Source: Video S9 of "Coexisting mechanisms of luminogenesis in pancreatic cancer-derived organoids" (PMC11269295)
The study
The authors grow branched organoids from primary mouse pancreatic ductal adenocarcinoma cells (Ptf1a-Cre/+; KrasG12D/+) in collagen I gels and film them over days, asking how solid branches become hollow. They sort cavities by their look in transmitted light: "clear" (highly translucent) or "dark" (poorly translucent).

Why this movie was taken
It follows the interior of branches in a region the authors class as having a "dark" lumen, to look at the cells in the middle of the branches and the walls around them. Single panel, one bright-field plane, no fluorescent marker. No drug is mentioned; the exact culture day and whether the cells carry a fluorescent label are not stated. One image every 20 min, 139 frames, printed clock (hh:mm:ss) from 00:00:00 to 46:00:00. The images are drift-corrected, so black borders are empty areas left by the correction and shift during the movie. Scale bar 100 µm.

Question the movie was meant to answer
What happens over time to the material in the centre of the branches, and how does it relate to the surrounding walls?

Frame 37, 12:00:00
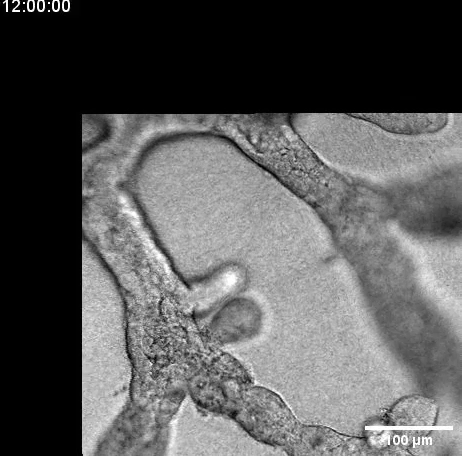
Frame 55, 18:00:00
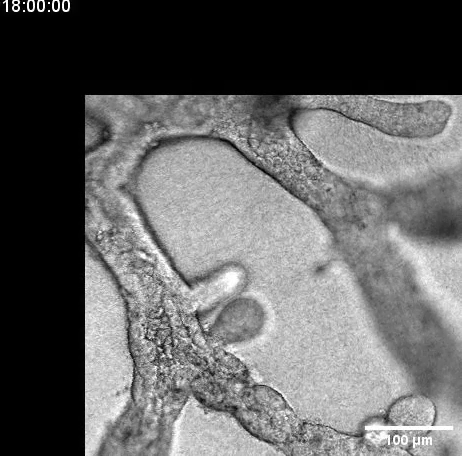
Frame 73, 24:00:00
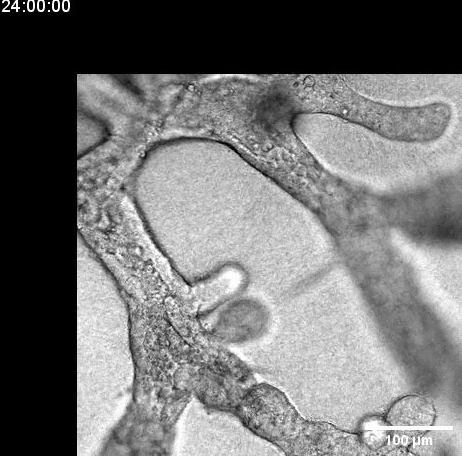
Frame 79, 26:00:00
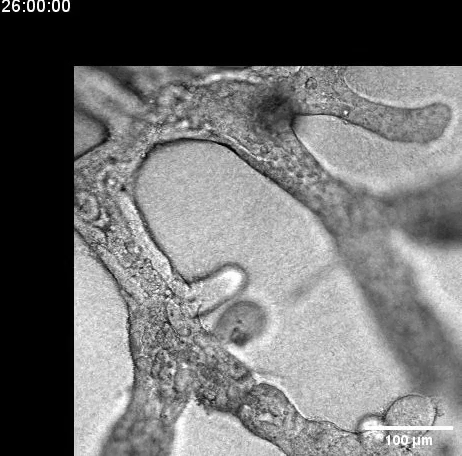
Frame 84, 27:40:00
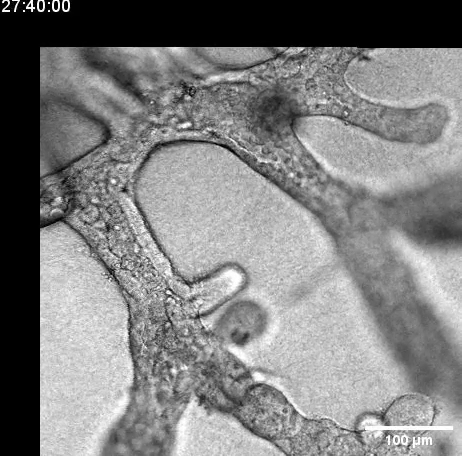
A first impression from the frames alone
A single straight process crosses the gel and ends on the opposite bud, forming a possible branch-to-branch bridge. Seen: from about 7:40 one thin process leaves the neighbouring branch, keeps a nearly constant heading, lengthens and thickens from a thin line to a broad band. By 43:20 it is continuous with the rounder bud in projection. Inference: so straight a course onto a bud suggests guidance, for example along collagen aligned by traction from both branches, followed by thickening as cells follow. The background is about hollowing and does not mention branches bridging while their cores stay filled. Both partners are out of focus, so true contact is unproven.

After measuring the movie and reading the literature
Cell strand crosses gel; opposite bud meets it
In one movie a strand grew from one tumour-organoid branch across the gel towards a bud on the facing branch, stopped short, and the bud then grew out along the same line until the two met in the image, though whether they truly touch is unknown.

Three tests that would decide the first reader's reading cannot be run here: depth, cell label, and collagen imaging or perturbation. What follows is one event in one movie, in projection; 0 of 4 other movies opened repeats it.

The strand is real. It leaves the right-hand branch as a stub at frames 24-30 and its tip reaches about 36 µm at frame 48 and 80 µm at frame 93. Its heading stays at 146-150 degrees to frame 72.

Two parts of the description change. First, it does not merely thicken. A dense body travels along it, from 21 µm out at frame 51 to 69 µm at frame 102, then stalls until about frame 123. A leading cell is the likely reading, but nothing is labelled. The strand first narrows, then broadens while bud and branch edges also blur, so width is not good evidence of growth. Integrated darkness rises about twofold from frame 66, which favours added material.

Second, the strand does not simply run onto the bud. A gap remains, brighter than the gel, until about frame 114. It then darkens in order from the bud towards the strand, over frames 107-124, at all three thresholds tried. The bud's edge advances towards the strand while its edges at +30 and +45 degrees do not, so blur alone is not the cause. The bud grew out; that the strand made it do so is untested.

Was the course set in advance? In frames 1-8 the darkest line from the branch edge lies on the later course and beats every line in a gel-wide scan. Against this, it weakens in later frames, similar lines occur elsewhere by a simpler score, gel texture is not parallel to the strand, and I knew the course when testing. An old retraction path is an equal alternative: the paper shows one under calyculin.

Also against attraction: the clear bud puts out a spike from about frame 111 and meets nothing, so several tips may simply have begun to grow again; and in mmc5 a branch aimed at another stops short.

The paper uses this movie for shuttling of core cells. Neither the text read nor Figures 1-4 and S2 show this strand. Invasive tips are known in these organoids, so the protrusion is a new case of a known kind. What is left as new is the meeting from both sides. A z-stack with nuclear and membrane labels and collagen reflectance, begun before the strand, would test it.

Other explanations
1. Overlap in projection at different depths. For: both out of focus; focus drifts; the strand looks more blurred than the bud at frames 100-118. Against: the bud grows into the gap along the strand's line; same defocus sign. 40%.
2. Defocus makes the thickening or closure. As contributor to strand width 80%; as sole cause of strand growth 15% (dark body moves, integrated darkness rises); as sole cause of closure 5% (bud edge advances only on the strand side).
3. Re-invasion of an old retraction track. The paper shows retraction along a path digested in collagen, under calyculin. Fits the faint early line as well as a collagen strand does. 25%.
4. General gel or external alignment, or a culture-wide late return of invasive tips, rather than attraction. For: the clear bud also puts out a spike from about frame 111 on a broadly similar line, so both buds start growing out in about the same period. Against: gel texture is not parallel to the strand. 40%.
5. Chance: one protrusion happens to head to a bud. n = 1 cannot exclude it. 35%.
6. Registration or encoding artefact: under 3% (texture moves with sample).
Rivals overlap, so figures do not sum to 100.

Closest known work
Nearest opened: PMC11269295 (source): same movie; reports spiky tips, their loss, and retraction along digested collagen paths. Left as new: one strand crossing to a facing branch and directed outgrowth of the bud on the same line.
PMC9445099 (same group, opened by word search only): same PDAC organoids, invasive protrusions that later round into buds, matrix deformation; none of the passages returned describes branches joining.
PMC12176653 (opened by word search only): PDAC branched organoid phenotypes; no branch joining in the passages returned.
PMC8115695 (abstract opening only): mammary organoid branches plastically reorganise collagen while elongating; concerns elongation, not joining.
PMC3972096 (abstract opening only): local collagen fibre arrangement and breast epithelial morphogenesis.
Lead from memory, not found in these searches: mammary acini interacting at a distance through collagen lines and becoming joined. If right, it is the same kind of event between separate acini.

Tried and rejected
Gaussian fits after about frame 80 hit bounds; replaced by integrated darkness and RMS width. Tip threshold fails where the strand is pale behind the body. First texture script crashed, redone. Short-segment test of the early line was unfair, as the target took the best of several offsets and controls did not; not relied on. Line scans in control gel areas gave similar z values, which counts against the early line; the full null scan supports it strongly only in frames 1-8. Simple thickening of a static strand rejected: the body moves. Uniform defocus as the cause of closure rejected: only strand-side bud edges advance. Bud radii on the strand side after frame 123 include the strand and are not bud size.

